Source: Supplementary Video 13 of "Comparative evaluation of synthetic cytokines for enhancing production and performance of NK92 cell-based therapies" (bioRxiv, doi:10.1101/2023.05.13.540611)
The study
The authors engineer NK92, a human natural killer-like cell line, to express one of several synthetic cytokines, and compare growth, activity against tumour cells and effects on neighbouring cells.

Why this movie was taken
It is one of a set of 4 h co-culture assays, with K562 alone and NK92 carrying an empty vector filmed as comparisons. Here the NK92 cells express DR18, a decoy-resistant form of IL18, with a 3xFLAG tag and an added IgE signal peptide for secretion. They were kept without IL2 for 1 day, then mixed with K562 human tumour cells at about 3 NK92 per K562. K562 express mScarlet-I (red); the engineered NK92 express mNeonGreen (green); DAPI in the medium (blue) is a viability stain that marks dead cells of either type. Colours are inferred from the filters used. Single field, 10x objective. The clock runs from 0h00m to 4h00m; the methods state one image every 5 min, but this file has 25 frames. The white boxes are not explained; no scale bar.

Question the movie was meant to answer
What happens to the K562 and NK92 cells, and to the DAPI signal, during co-culture?

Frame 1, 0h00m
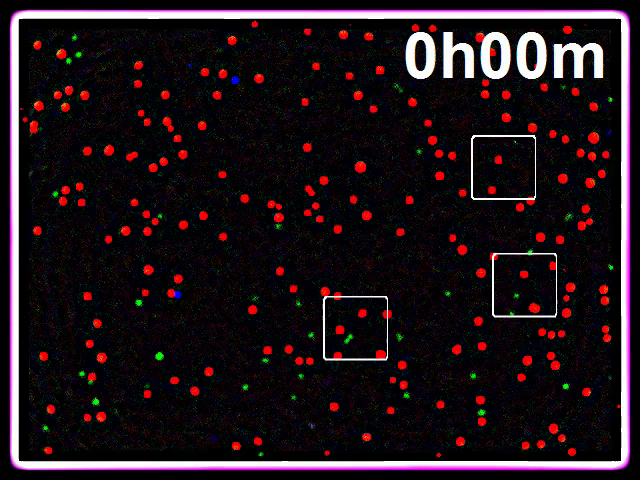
This is a killing assay between NK92 effectors and K562, a human leukaemia line with very little MHC class I, so it barely engages the inhibitory receptors that restrain NK cells. In other work, NK cells crawl until they touch such a target, form a synapse and release perforin and granzymes. The target's membrane then fails, letting cytosolic protein leak out and DAPI reach its DNA, so mScarlet-I loss with DAPI gain would report death.

NK92 normally depend on IL2, withdrawn here for a day. DR18 activates the IL18 receptor but escapes the decoy IL18BP, and the IgE signal peptide routes it through the secretory pathway. The test is whether NK92 supplied with this signal still kill; the comparison films are needed to credit DR18 itself.

At the start the targets are almost all intact: well over a hundred round, bright K562 are scattered singly or in small groups, and only about two cells are strongly DAPI-positive, one of them touching a K562. These probably died before filming. The NK92 are dim, small and mostly apart from targets, so few conjugates have formed. Far fewer NK92 than K562 are visible despite the 3:1 mix, so many effectors probably express too little mNeonGreen to detect, and apparently solitary K562 may already have unseen neighbours.

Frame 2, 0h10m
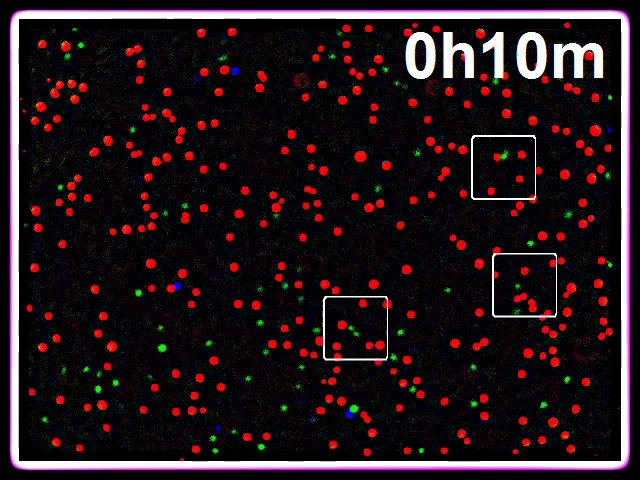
The co-culture is still settling rather than killing. Clearly more K562 and somewhat more NK92 occupy the focal plane than at 0h00m, far too fast for division, since K562 take roughly a day to double. Suspended cells are probably sinking onto the floor of the well; a few faint K562 rings look like cells still above focus. So some of the NK92 shortage I put down to weak mNeonGreen was probably cells not yet landed, though visible effectors remain well below 3:1.

Settling brings effectors and targets within reach. In the upper box an NK92 now lies against a K562 that had no bright neighbour before, and in the lower box a pair of NK92 sits closer to a target. Both K562 keep their mScarlet-I without DAPI, so their membranes are still intact.

One new strongly DAPI-positive cell lies against a bright NK92 low in the field. Neither was there earlier, so it may have landed already dead and cannot be counted as a kill.

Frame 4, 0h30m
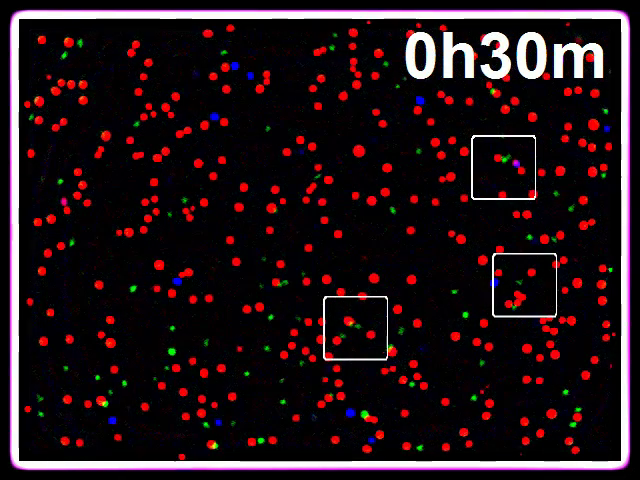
The first well-timed K562 deaths occur, but without a visible killer in contact. In the upper box, a K562 with no DAPI at 0h10m takes it up by 0h20m, and by 0h30m its DAPI is stronger and its mScarlet-I weaker. This target was already on the floor and alive, so its death can be timed. DAPI entry with mScarlet-I still inside fits a membrane that has just failed. Yet the nearby NK92 is pressed against a different K562, which stays intact, and more than half a K562 width still separates it from the dying one at 0h20m, closing to almost nothing by 0h30m. A brief touch between images, an unseen dim NK92, or a K562 already failing could each explain the death. A second K562, near the left edge, is newly positive for both signals, also with its nearest bright NK92 about a cell width away.

Effectors are only starting to find targets: about a quarter of visible NK92 touch a K562, no more than random placement would give. In the lowest box an NK92 has stayed against its K562 for about 10 minutes without DAPI entry, so that synapse is either still short of a lethal hit or unproductive.

Several other new DAPI-positive cells lack mScarlet-I. In the companion film of K562 alone, similar bodies also appear within the first 30 minutes, so most here are probably dead cells that have just settled.

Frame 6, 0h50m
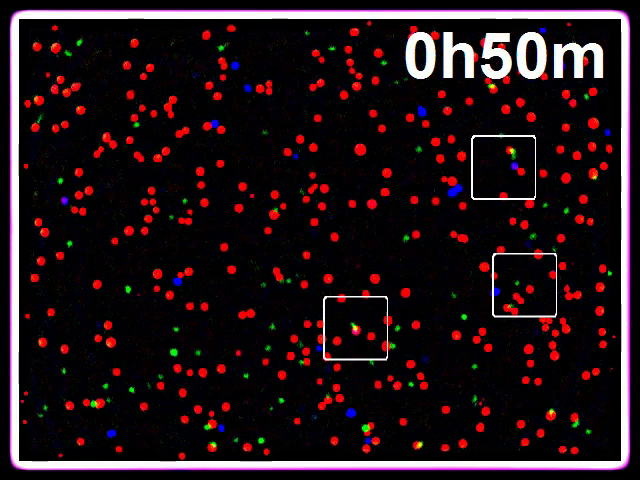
The lowest-box synapse I called short of a lethal hit or unproductive now looks lethal. After at least 20 minutes against the same NK92, the K562 starts to take up DAPI by 0h40m and is clearly positive at 0h50m, with the NK92 still attached. Its strong remaining mScarlet-I fits a membrane that has only just failed. This is the first death here with the effector visibly in contact beforehand.

The two earlier casualties show what follows. The upper-box and left-edge K562 lose mScarlet-I over 20–30 minutes as DAPI comes to dominate, so cytosol leaks out slowly and sudden DAPI-only cells are less likely to be fresh kills. One such pair, near the upper box, appears blurred at 0h40m and sharp at 0h50m: probably already-dead cells sinking into focus.

The upper-box NK92 has stayed against its intact K562 since 0h10m and now overlaps it, and the two shift together, so this looks like a stable conjugate rather than a new attack. That K562 still shows no DAPI after about 40 minutes. Most K562 remain intact, including those touching an NK92 in the middle box.

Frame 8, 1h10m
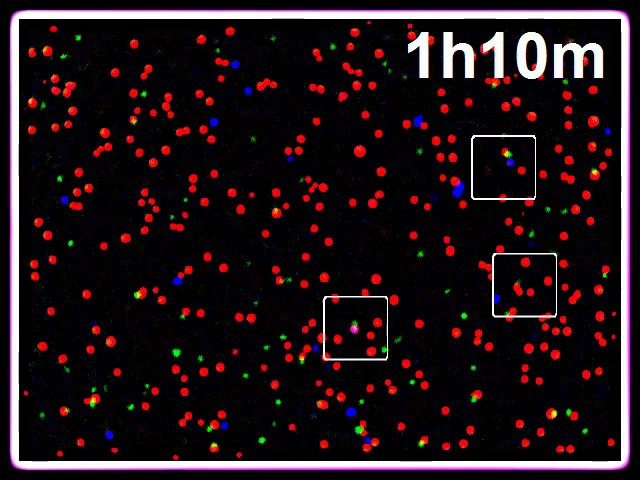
Over these 20 minutes the NK92 engage more targets without a clear new kill. No K562 becomes newly and strongly DAPI-positive, but about two in five visible NK92 now touch a K562, more than chance placement would give, including one on the left that was isolated before and one that reaches a small K562 in the middle box at 1h10m. Recognition is running ahead of lethal hits, as expected if a synapse needs tens of minutes to breach the membrane. The number of DAPI-only cells has also levelled off, supporting the idea that many of them were already dead when they landed.

The dying targets differ in how fast they empty. The left-edge and upper-box K562 are now almost entirely DAPI, whereas the lowest-box K562 gains DAPI but keeps much of its mScarlet-I about 30 minutes after uptake began, probably because its membrane damage is smaller. Its NK92 shifts position but has not clearly let go.

The upper-box NK92 rounds up between the dead K562 and its intact partner, then overlaps the partner again. After an hour of contact that K562 still excludes DAPI, so the synapse is not yet lethal.

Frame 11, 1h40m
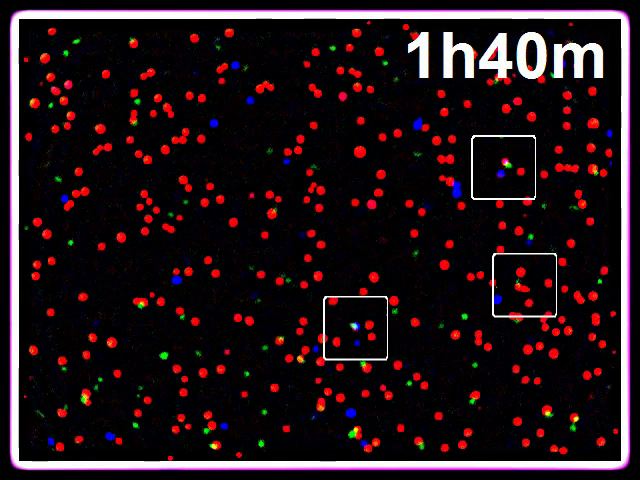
The upper-box NK92 now appears to kill the K562 it has held since 0h10m. It lies between this K562 and the earlier casualty at 1h20m, while its partner still excludes DAPI, then overlaps the partner as DAPI enters by 1h30m and strengthens by 1h40m. The membrane therefore fails after roughly 80 minutes of contact, against 20–30 minutes in the lowest box, so the time from contact to lethal damage varies widely between pairs. Whether this is a serial kill is open: the first K562 died about 70 minutes earlier, before this NK92 was seen to touch it.

The lowest-box target has lost most of its mScarlet-I after holding it through 1h20m, so its slow leak has become near-complete emptying. DAPI now overlaps the NK92 there, so the effector may lie over its dead target or be dying itself. A second DAPI-only body below it, seen from 1h30m, has no clear origin.

A few K562 elsewhere, including two on the upper left, begin to gain weak DAPI while keeping mScarlet-I, without an obvious bright NK92 in contact: either dim effectors or spontaneous damage. Most K562 stay intact, including the middle-box target despite about 30 minutes of contact.

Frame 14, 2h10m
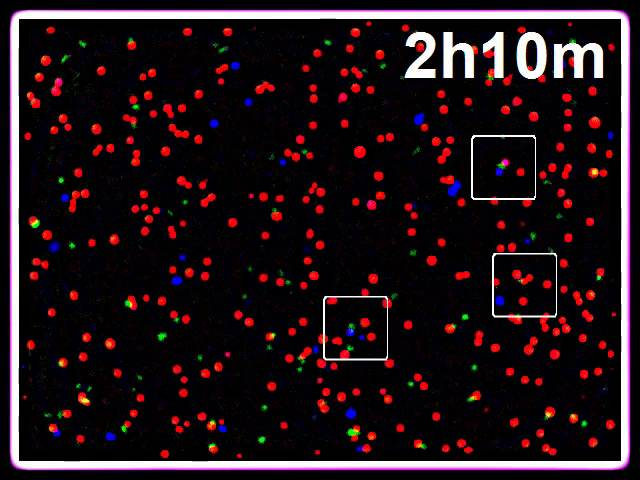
The system is holding its conjugates rather than adding clear kills. More than half of visible NK92 now touch a K562, about twice what random placement would give. The upper-box NK92 remains with the two DAPI-positive K562, stretching and rounding between them for the full 30 minutes, and has not reached the intact K562 beside them. Its own target holds DAPI and mScarlet-I together about 40 minutes after uptake, so it is emptying more slowly than the earlier casualty did; perhaps its membrane lesions are smaller. In other work, cytotoxic T cells detach late when target lysis is impaired (PMC9299089), which could explain the lingering if this K562 is only partly damaged.

In the lowest box, the NK92 now partly separates from the DAPI-positive body as distinct mNeonGreen, which favours overlap with its dead target over death of the effector. A second NK92 has crawled in from below and lies beside an intact K562.

At the left edge an NK92 has moved onto an intact K562. A blurred DAPI-only body nearby has no visible dying precursor, so it probably drifted in. Weakly DAPI-positive K562 elsewhere hardly change, and the middle-box contact remains non-lethal.

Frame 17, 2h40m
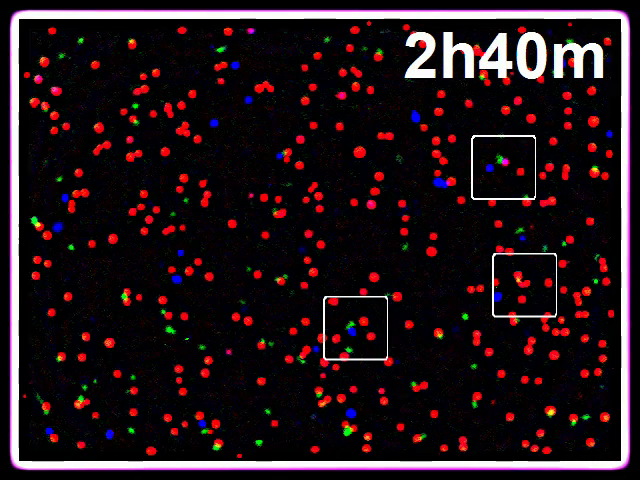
No K562 fails abruptly in this interval; what grows is a slow, weak DAPI signal. The two K562 on the upper left that were already faintly positive keep brightening, and a few others, including some above centre, creep up as well, all with mScarlet-I retained. Their DAPI climbs over an hour or more, unlike the boxed deaths, where it jumped within 10 minutes or so. None has a bright NK92 steadily attached, so dim NK92, sublethal damage or spontaneous permeability remain possible; cells like this are rare in the film of K562 alone.

The first, emptied upper-box casualty drifts away while the NK92 stays against the second. That K562 has held DAPI with substantial mScarlet-I for over an hour since uptake began, so it leaks slowly, and the lingering contact follows the fresher target. Another NK92 crawls across the box's lower corner and reaches an intact K562 by 2h40m, showing that effectors still search.

The left-edge NK92 stretches along its K562. The middle-box NK92, still beside the small K562 it reached at 1h10m, now also pulls onto a larger neighbour, yet neither clearly takes up DAPI. Contact still outpaces lethal hits. The blurred left-edge DAPI-only body is now sharper, supporting settling rather than a fresh kill.

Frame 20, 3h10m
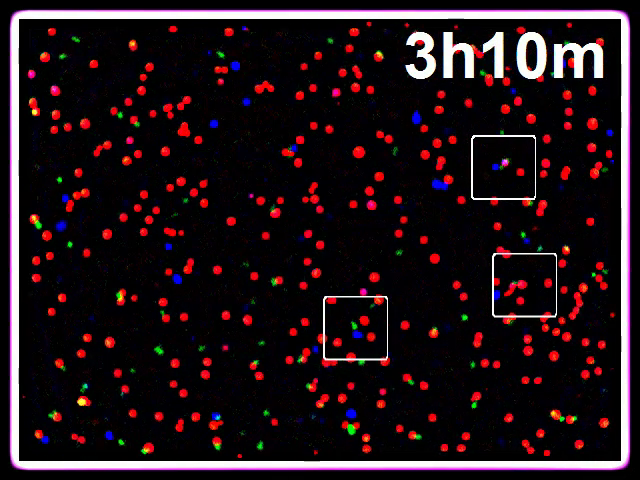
The middle-box contact may finally be turning lethal, and for two targets at once. Its NK92 overlaps the larger K562 at 2h50m while still beside the small one it reached at 1h10m; by 3h00m both show weak DAPI, slightly stronger at 3h10m, and both keep their mScarlet-I. That fits early or small membrane breaches. The small K562 had nearly two hours of contact, the larger one only about 20 minutes of clear overlap, so contact time alone does not set the moment of damage. A K562 just above the lowest box also becomes clearly DAPI-positive between 2h40m and 3h10m, with no NK92 visibly attached.

In the upper box the emptied first casualty moves back against the NK92, which then spreads over the second. That K562 still retains mScarlet-I about 1h40m after DAPI entry.

The lowest-box NK92 overlaps its DAPI-positive body at 3h00m and separates again, supporting its survival. At lower left, a small NK92 that lay beside a DAPI-only body at 3h00m now coincides with it, so it is probably crossing a dead cell rather than dying. About two thirds of visible NK92 now touch a K562, yet most K562 remain intact, even in bright, close contacts.

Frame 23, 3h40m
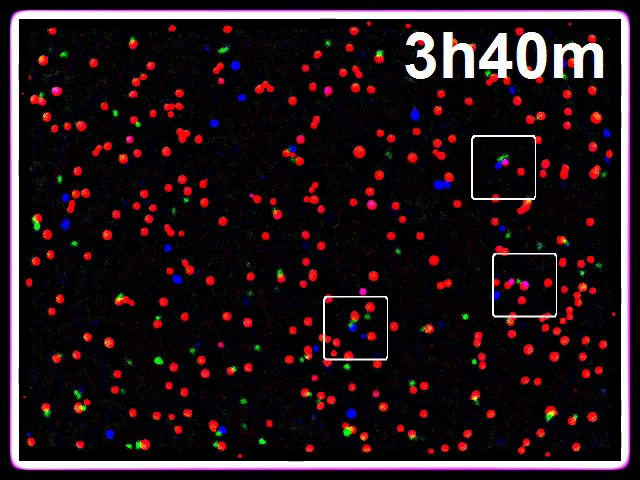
The middle-box contact now looks lethal for both targets. The K562 on either side of its NK92 show clear DAPI by 3h20m, and it strengthens through 3h40m while strong mScarlet-I remains, so their membranes are only beginning to leak. The NK92 sits between them, so it probably delivered both hits close together, and DAPI rises in step in the two. An unseen dim NK92 could have contributed. One of these K562 had been touched for nearly two hours before uptake, the other clearly overlapped for only about 20 minutes, which suggests the NK92 armed or fired late rather than each target needing a fixed contact time; repeated sublethal hits, as described for cytotoxic T cells (PMC8410835), could add to it.

The upper-box NK92 shifts off the second DAPI-positive K562 by 3h30m and spreads beside both, still touching; it has not engaged the intact K562 nearby. The lowest-box NK92 stretches from its dead target and overlaps an intact K562 by 3h30m–3h40m, possibly starting another attack.

Just above the middle box, a dim NK92 carries DAPI with mNeonGreen, as it has weakly for an hour or more, so it may be a dying effector. Most K562 remain intact.

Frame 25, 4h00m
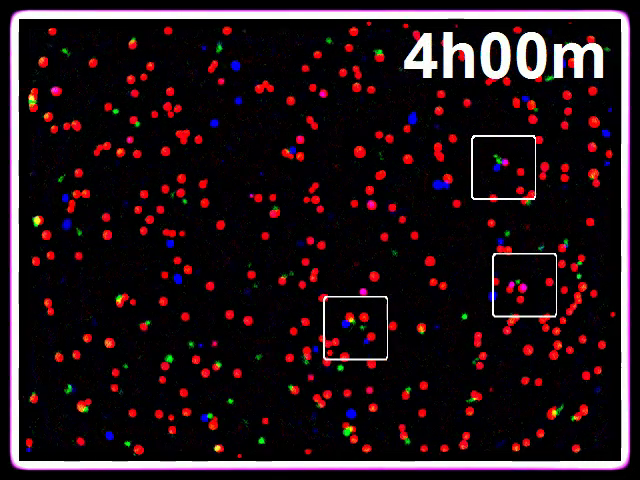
The assay ends with NK92 still crawling and forming contacts, but with no clear new kill in these last 20 minutes. About 70% of visible NK92 now touch a K562, well over twice what random placement would give. In the lowest box, the NK92 lies between its dead target and one intact K562, which it overlaps, while a separate NK92 beside a second intact K562 moves slightly away. Neither K562 takes up DAPI, so a serial attack there stays unproven. Another NK92 now overlaps a K562 at the upper left edge, and the effector at the upper box's lower corner shifts partly off its K562, which still excludes DAPI. At the lower edge of the middle box an NK92 has kept touching K562 since 0h20m without strong DAPI entry.

The middle-box pair keeps both DAPI and mScarlet-I, with the NK92 between them. The second upper-box K562 still holds mScarlet-I about 2.5 hours after DAPI entry, so DAPI is the better death timer; small or partly resealed membrane lesions might explain the retention.

The dim NK92 above the middle box keeps its DAPI, supporting effector death. After four hours these NK92 probably kill a few of the targets they hold, and one may have killed two, yet most K562 survive; only the comparison films can show whether DR18 helps.

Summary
NK92 effectors find K562 targets by contact and appear to breach some of their membranes, letting DAPI reach DNA and, at variable speed, mScarlet-I escape. Over the first 10 minutes cells mainly settle, so early counts reflect landing. The first well-timed K562 deaths, in the upper box by 0h20m and at the left edge by 0h30m, have no NK92 visibly attached. Contact-linked deaths follow: the lowest-box K562 at 0h40m–0h50m after at least 20 minutes against its NK92, and an upper-box K562 at 1h30m after about 80 minutes. In the middle box, two K562 beside one NK92 gain weak DAPI together at 3h00m and are clearly positive by 3h20m. Other K562 become weakly DAPI-positive slowly, from about 1h20m, mostly without a visible effector. The share of visible NK92 touching a K562 climbs from about a quarter at 0h30m, no more than chance, to about 70% at 4h00m, yet most K562 exclude DAPI. The limiting step therefore seems to be turning contact into lethal damage, as well as finding targets.

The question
Partly answered. NK92 stay motile, increasingly engage K562 and probably kill a few; the boxed events at 0h50m, 1h40m and 3h10m–4h00m show this best. DAPI-only bodies rise from two to about 20, with a fast early part that also occurs in the film of K562 alone (one to about nine in 30 minutes, then flat), so many settled already dead. K562 carrying both DAPI and mScarlet-I rise from none to about 14 of roughly 250, against about two of 320 in K562 alone, so the later rise probably depends on NK92. A few NK92 may have died, but overlap makes this uncertain. Many effectors may be too dim to see, so kills cannot all be assigned, and 10-minute sampling hides brief contacts. The films do not show a gain from DR18: in the empty-vector film most K562 become weakly DAPI-positive by 4h00m, including many in areas without visible NK92. That diffuse signal, far fewer visible effectors here, and possibly different display settings prevent a fair ranking.

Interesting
Victims empty at different rates. The first upper-box K562 loses most mScarlet-I within about 30 minutes; the second keeps most of its displayed signal about 2.5 hours after DAPI entry. Lesions may differ in size or partly reseal. The difference is clear, the cause a guess; test with dextrans of different sizes, calcium imaging and repair inhibitors.

The upper-box NK92 holds one K562 from 0h10m, about 80 minutes before DAPI entry, then lingers for 2.5 hours and does not engage an intact K562 nearby. Failed detachment could limit serial killing. I am fairly sure of the lingering, not the reason; track contact times with a caspase reporter in targets and block caspases.

Middle-box targets become DAPI-positive together although one was touched for nearly two hours and the other clearly overlapped for about 20 minutes. Delayed granule release, repeated sublethal hits or an unseen effector could explain this. Confidence is low to moderate; image labelled granules and perforin-deficient NK92 at higher magnification, with every NK92 dye-labelled.

